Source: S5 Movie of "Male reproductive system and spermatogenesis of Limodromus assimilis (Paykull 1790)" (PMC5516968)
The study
The authors describe the anatomy of the male genital tract of the ground beetle Limodromus assimilis and how its sperm develop, using light, super-resolution and electron microscopy. Beetles were wild-caught adult males; organs were dissected into Ringer's solution.

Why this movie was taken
It is part of the description of the first region of the spermatic duct (vas deferens I), a coiled tube whose wall bears many small protrusions called diverticula. It is a live observation of dissected tissue, in a single panel; the duct looks pale against a dark background. No fluorescent marker or stain is mentioned for it, and there is no genetic or drug treatment. The caption mentions an arrow; a mouse-pointer arrow is visible in the last frame, and this may be the one meant. The file looks like a screen recording: the text at top left of the first frame is a media-player message, not an experimental clock. Frame interval, real duration and scale are not given.

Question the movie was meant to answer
How do the diverticula and the duct wall look in living tissue, and does their shape or position change over time, and if so, how and where?

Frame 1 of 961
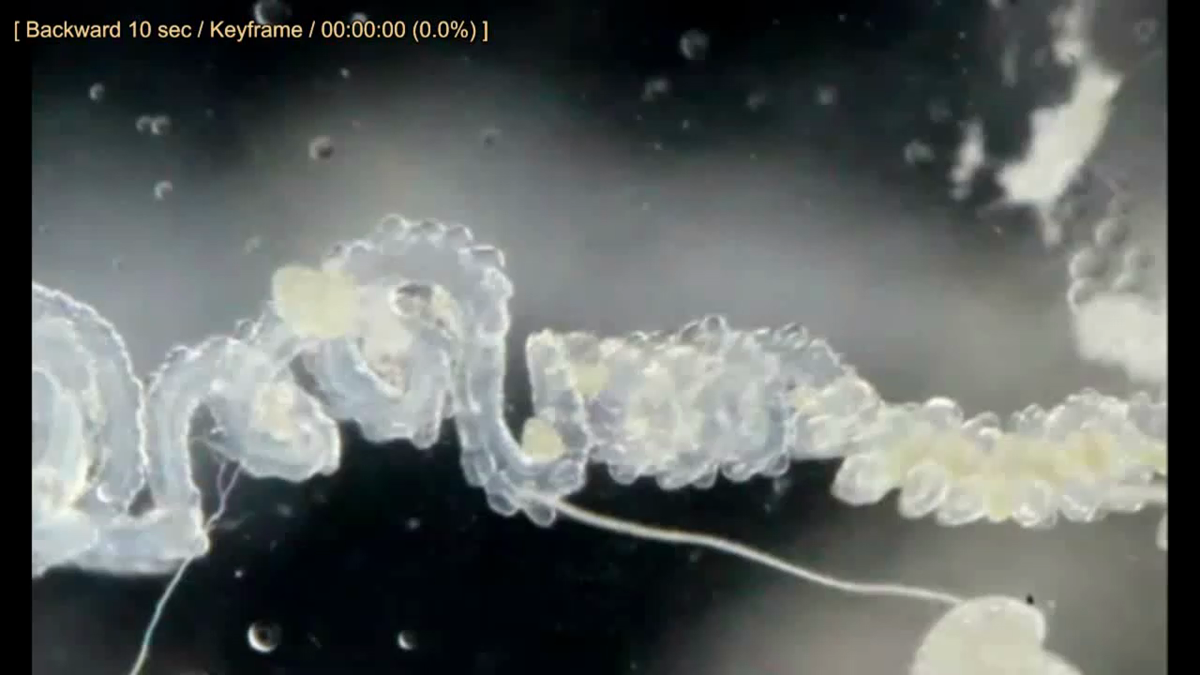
This is the first region of a ground beetle's sperm duct, vas deferens I, which carries sperm from the testis toward the lower ducts. In another ground beetle, Carabus lefebvrei, the corresponding region is a secretory epithelium over a basal muscle layer, and sperm heads attach there to material the epithelium secretes into the lumen [PMC11594339]. If this duct has a similar muscle layer, it may keep contracting after dissection, as isolated seminal vesicles and ejaculatory ducts do in a bug [PMC10146185]. The diverticula are outpocketings of the wall. They add surface and volume, and could serve for secretion, uptake or temporary sperm holding; this view cannot separate these roles.

The duct is still coiled, its loops probably held together by connective tissue and tracheae. Translucent, rounded diverticula stud its outer edge, and their smooth, full outlines suggest that the wall is intact and the pockets are fluid-filled. Along the exposed loops they are small and sit on a broad, grey-blue tube; in the stretch on the far side of the tight coil they are larger and more crowded around a yellowish core, so the duct may differ along its length. The opaque yellowish lobes between the loops are probably fat body, and the thin strands may be tracheae or connective tissue.

Nothing is stained, so contrast comes from light scattered by the tissue. One frame cannot show motility: the test is whether individual diverticula shorten, bend or shift relative to their neighbours, separately from drift of the whole duct.

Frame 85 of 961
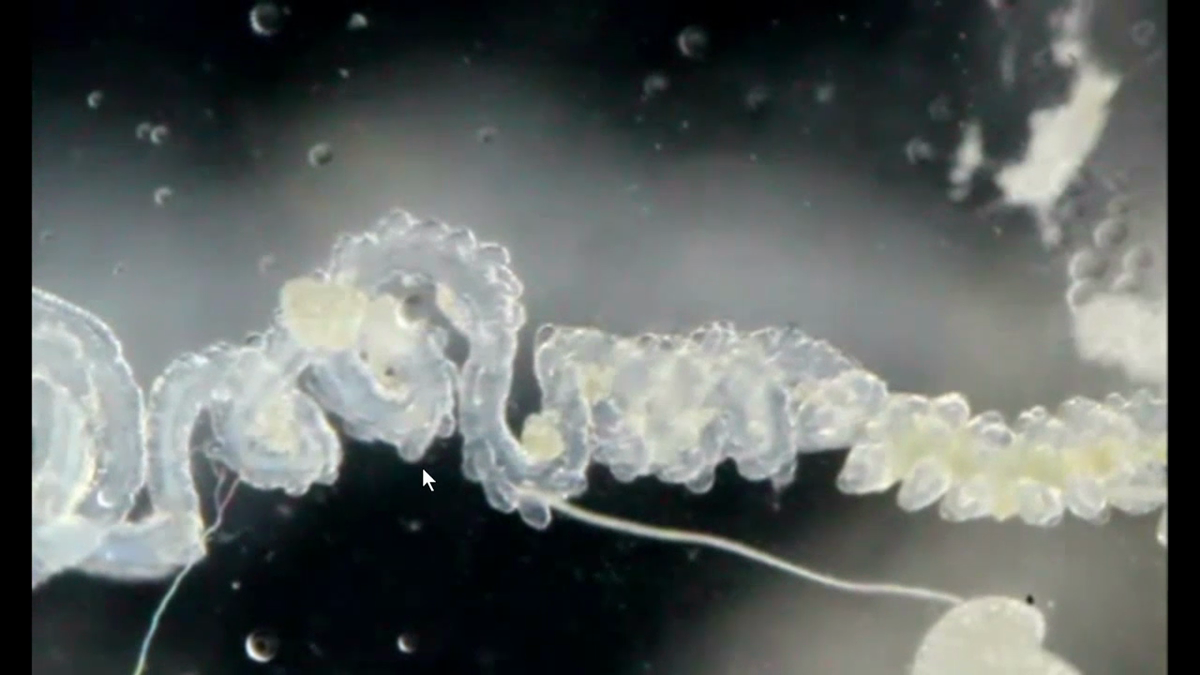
The duct is actively moving: its loops bend and roll against one another, most likely because visceral muscle in the wall is still contracting after dissection. The central arch and the upper descending limb shift toward the tight coil early on. In the last third of the interval the inner loop swings the other way, and these opposite movements open a gap between limb and loop. Drift of the whole preparation would not move two neighbouring bends apart, and the long thread and the body it joins hardly move. However, bubbles above the arch sink more than half as far as the yellowish lobe below them, so fluid movement may share in that sinking.

The loops do not change in unison. On the inner loop, near the pointer, a diverticulum comes to project clearly from the lower edge early on. The neighbouring loop keeps a smooth, angular edge for most of the interval, then becomes rounder and knobbly near the end. This suggests local contractions rather than one synchronous squeeze.

Diverticula also stand out more separately along the yellowish stretch. They may be moving themselves, but a wall that shortens or rolls beneath them could expose them passively. No transport of luminal contents can be seen.

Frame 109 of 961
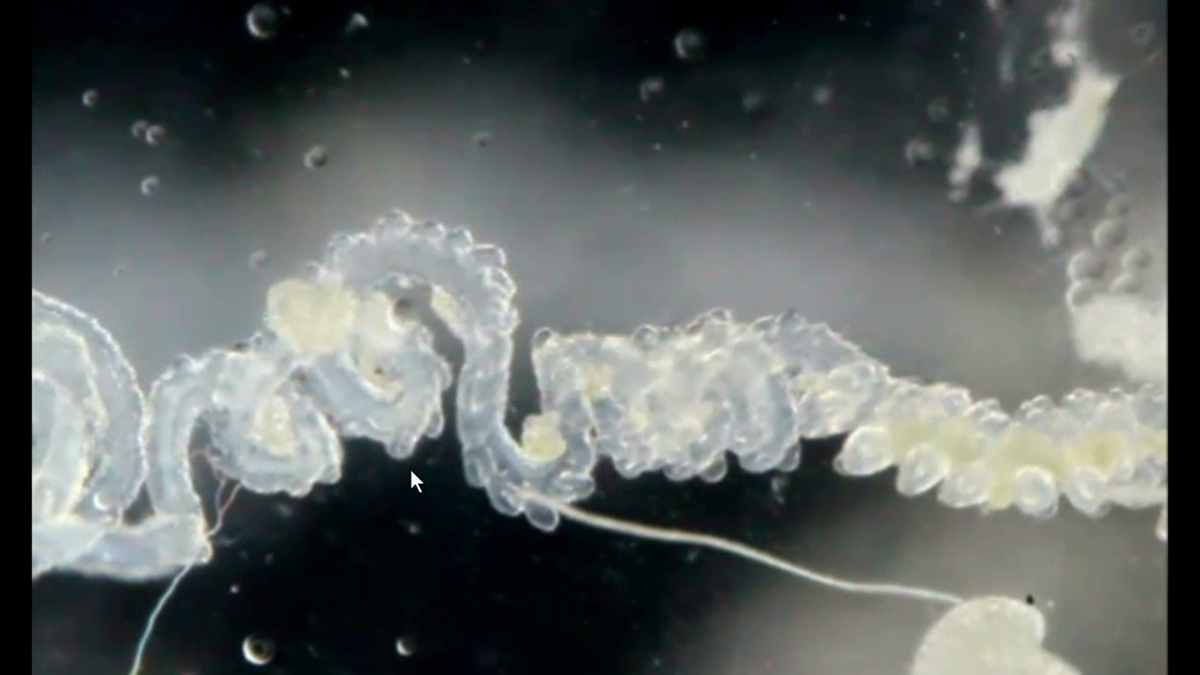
The duct keeps moving, and the site of greatest movement now includes the tight coil and the yellowish stretch beyond it. Both lift gradually over the interval, while the long thread and its attached body stay almost still, so the displacement is again local. Wall muscle shortening or rolling the coil and pulling its neighbour along would fit, although the muscle itself cannot be seen.

Along the yellowish stretch, neighbouring diverticula rise together and largely keep their spacing. That favours passive carriage by the wall beneath them over each pocket contracting independently. Some turn a rounder face to view, which a slight roll of the duct would explain; no diverticulum clearly empties or collapses.

The inner loop swings still farther from the descending limb, so the gap between them widens. The arch reverses its earlier shift, moving back together with the yellowish lobe and the limb's upper part, while the limb's foot moves slightly the other way, so the limb pivots rather than sliding as a whole. Some nearby bubbles also drift back with the arch, so fluid movement may contribute here.

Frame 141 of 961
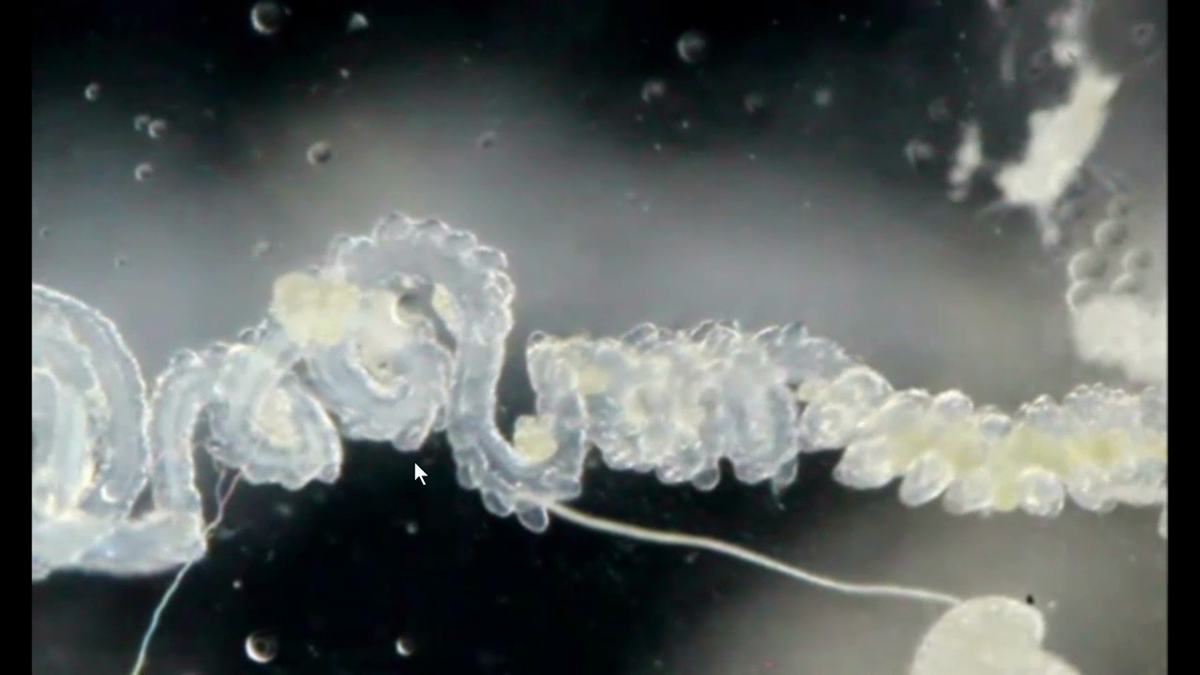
The tight coil now relaxes or rolls back. After little change at first, its upper edge settles in the second half of the interval, partly reversing its earlier lift, and its sloping upper loop draws back from the junction with the yellowish stretch. Such reversal fits alternating contraction and relaxation of wall muscle better than a steady collapse of the dissected tissue.

As the loop withdraws, rounded diverticula come into view at the junction, and the grey-blue loops within the coil become easier to tell apart. The pockets nearest the coil descend and turn a longer profile to view, while those farther along barely move. This gradient suggests that the wall rolls or bends near the coil and carries its pockets with it; swelling or active bending of single diverticula is not needed to explain it.

The descending limb swings back toward the inner loop, closing the gap that opened earlier. The body at the thread's far end stays still, so this is again local movement.

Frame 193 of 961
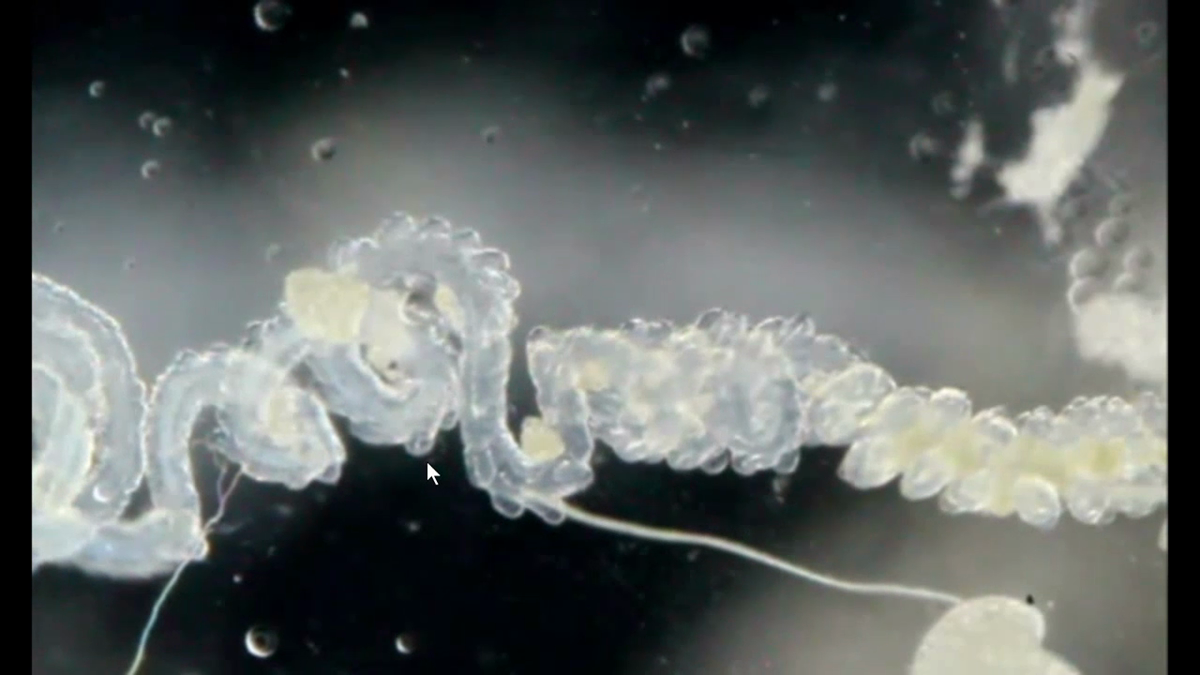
The tight coil rolls or tightens again, reversing part of its last relaxation, as expected if wall muscle is alternating between shortening and release. Its lower edge rises gradually and somewhat more than its upper edge, while the small gap at the junction with the yellowish stretch closes by mid-interval and stays closed. The lower diverticula ride up with the wall, keeping their order and rounded outlines but projecting less; rotation or a local pull on the wall beneath them would explain this without emptying.

The far part of the yellowish stretch sinks slightly as the coil lifts, so the two regions are not moving as one rigid piece. Mechanical coupling, or separate local contractions, could produce this.

The arch, its yellowish lobe and the descending limb move back toward the coil, so this limb has also reversed again. Some upper bubbles drift the same way, but less, so fluid flow may contribute. The thread's attached body stays still.

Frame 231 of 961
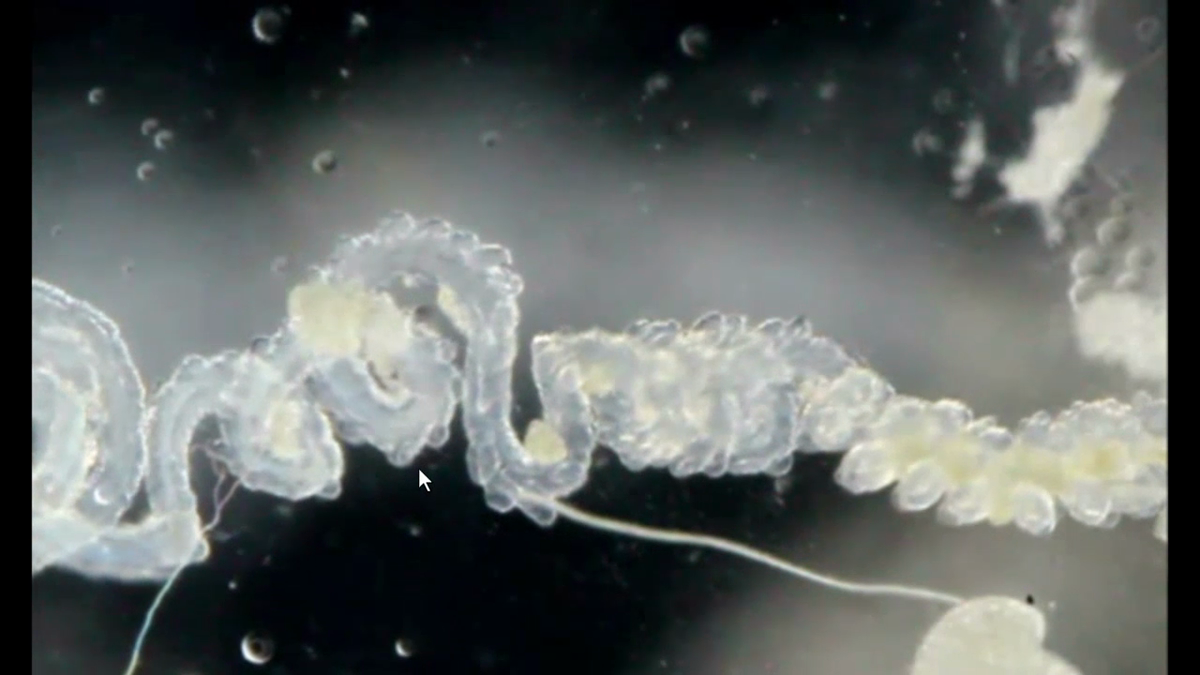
The inner loop now swings sideways away from the descending limb, reopening the gap between them that closed earlier. This recurrence suits repeated shortening and release of wall muscle at this bend. The movement is sudden: the loop holds its place for most of the interval, then near the end shifts by about a third of the limb's width and rounds out, while the arch above it keeps its crest almost in place.

The projecting diverticulum on the inner loop's lower edge shifts away from the limb, and others come into profile along the side that was pressed against it. They stay rounded, so the turning wall has probably exposed them rather than inflated them.

The yellowish lobes and the neighbouring loop sink at about the same time. Bubbles above the arch sink almost as far as they do, so this downward part may be a surge of fluid, or fluid pushed along by the tissue, and is weak evidence of contraction there. The bubbles show no matching sideways shift, so the inner loop's swing is the better sign of local deformation. The tight coil's lower edge and the near part of the yellowish stretch also settle slightly, and the thread's attached body stays still.

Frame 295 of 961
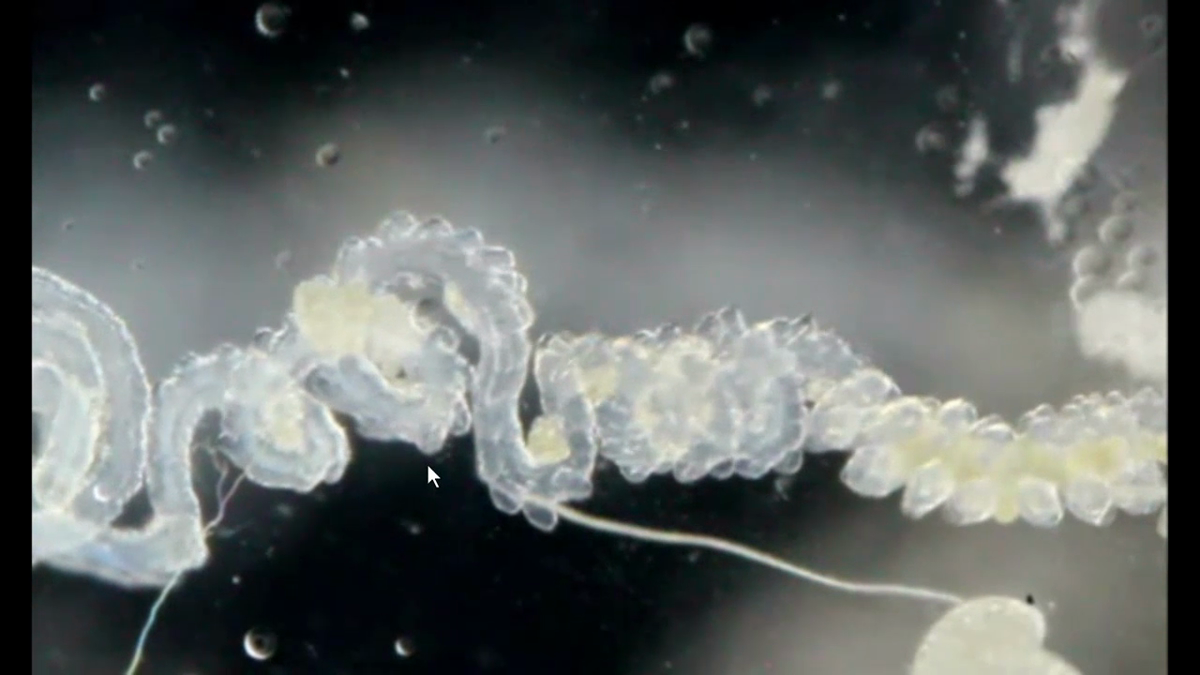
The inner loop reverses its last swing and tightens or rolls back up under the arch, so this bend is again alternating between shortening and release, as wall muscle would do. Its lower edge lifts mostly in the first half of the interval. Its sideways swing toward the descending limb comes in two steps with a pause between, and the later step, at the end, is the larger. The cleft between the loop and its yellowish lobe narrows. The neighbouring loop's lower edge rises too, so adjacent bends may be mechanically coupled.

The projecting diverticulum travels with the turning wall and turns a broader, lower outline to view before the last step, again without clear emptying, which suits passive carriage. The descending limb shifts toward the tight coil, narrowing the gap there, while the thread's attached body stays still. Bubbles above the arch rise about as much as the two loops but hardly move sideways, so fluid flow could explain part of the lift but not the swing.

Diverticula along the arch and tight coil now stand out more separately. Slight wall rotation could expose them, but a focus change could too, so this is not evidence of swelling.

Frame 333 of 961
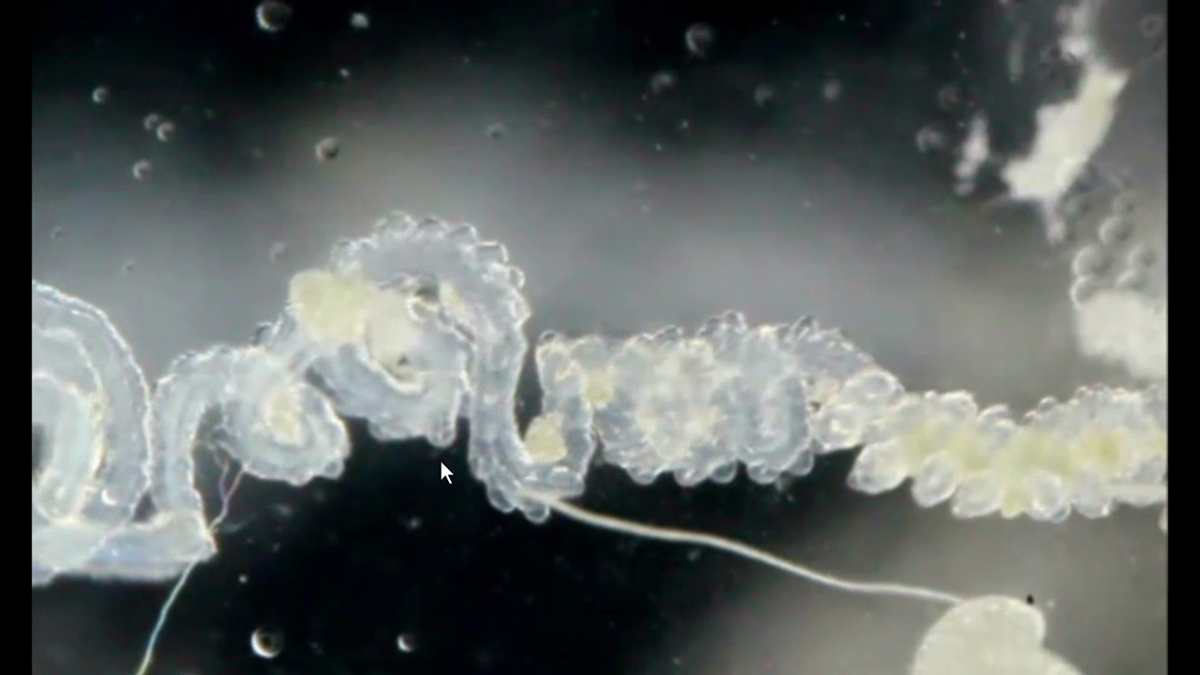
The activity now includes the large outer loop beyond the neighbouring loop, so the deformation is not confined to the bends described so far. This loop's crest settles gradually while its side next to the neighbouring loop stays almost in place. The broad segment beneath it tilts: its free end rises and moves away from the large loop as its other end sinks slightly, carrying the attached thin strand along. Wall muscle shortening in one bend and levering its neighbours would explain this, but passive settling of the loop would too, since there is no reversal here yet. A bubble below that segment moves sideways about as far, so a local current is also possible.

The inner loop keeps swinging toward the descending limb and presses against it, moving several times farther than the limb does. The arch and the top of the limb swing back slightly from the tight coil, reopening the gap that had narrowed. The tight coil shifts slightly the other way, so the two bends are not drifting together. Bubbles above the arch mostly rise along with the yellowish lobe, so weak currents may contribute to that.

Junction diverticula show rounder faces but none clearly empties, which again suggests rotation of the wall beneath them.

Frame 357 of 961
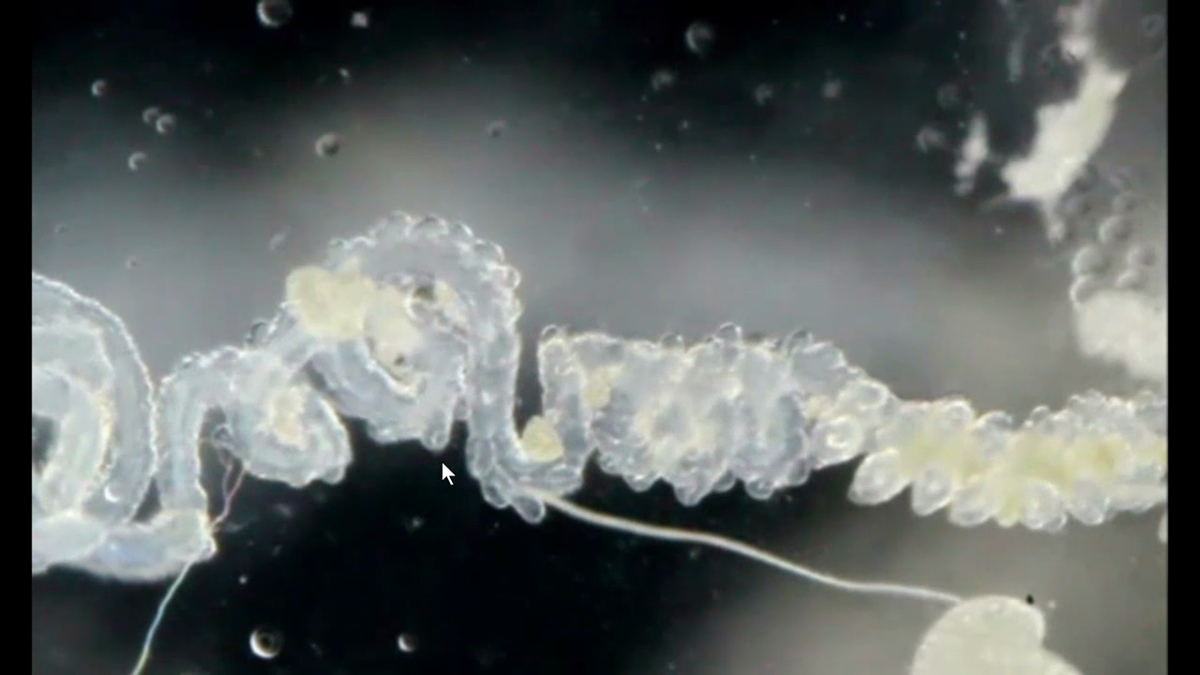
The tight coil rolls or relaxes downward again, reversing its earlier lift a second time, as expected if wall muscle is repeatedly shortening and letting go. It holds nearly still at first, then settles through the second half of the interval, with its lower edge dropping slightly more than its upper one. The lower diverticula swing into longer, more separate profiles while keeping their order, and the upper ones sink with the wall. This again suits a turning wall carrying its pockets, although brief lengthening of single pockets cannot be excluded. The near part of the yellowish stretch descends too, probably pulled by the coil.

The large outer loop moves the opposite way: its crest rises and the far end of the segment beneath it lifts. That reversal weakens the earlier idea of passive settling. However, nearby bubbles rise by a similar amount, so local fluid movement could be carrying this loop. The thread's attached body stays still.

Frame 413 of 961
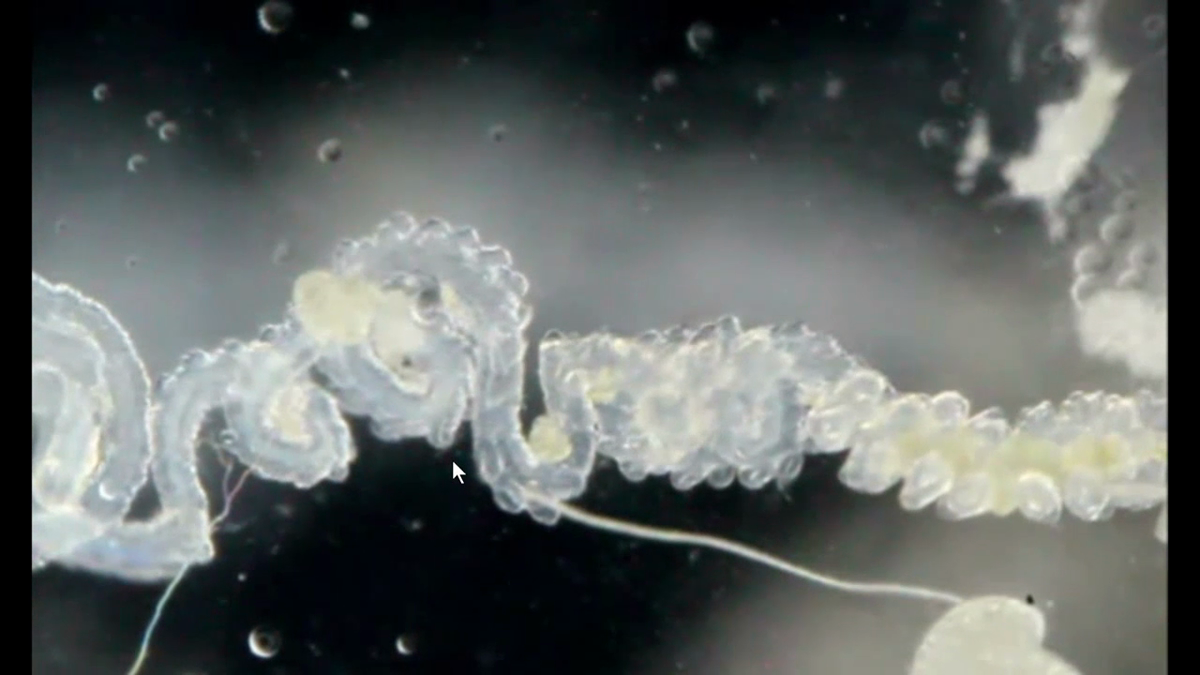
The tight coil lifts or tightens again, a third upward swing, which strengthens the case for repeated shortening and release of wall muscle. The movement has two phases. First, the near part of the yellowish stretch is drawn toward the coil while the coil's upper edge is still sinking slightly. Then, from about mid-interval, coil and stretch rise together, slowing near the end. An initial pull along the duct followed by a roll or bend would fit, though the muscle layers producing it cannot be seen. Bubbles above the duct sink slightly meanwhile, so drift of the fluid is a poor explanation for this lift.

The coil's lower diverticula turn into shorter profiles, while those on the yellowish stretch show broader faces and stay full. Both keep their order, again favouring carriage by a turning wall over contraction or emptying of single pockets.

The arch and descending limb swing toward the coil, narrowing the gap once more, so this bend is alternating too. The thread's attached body stays still.

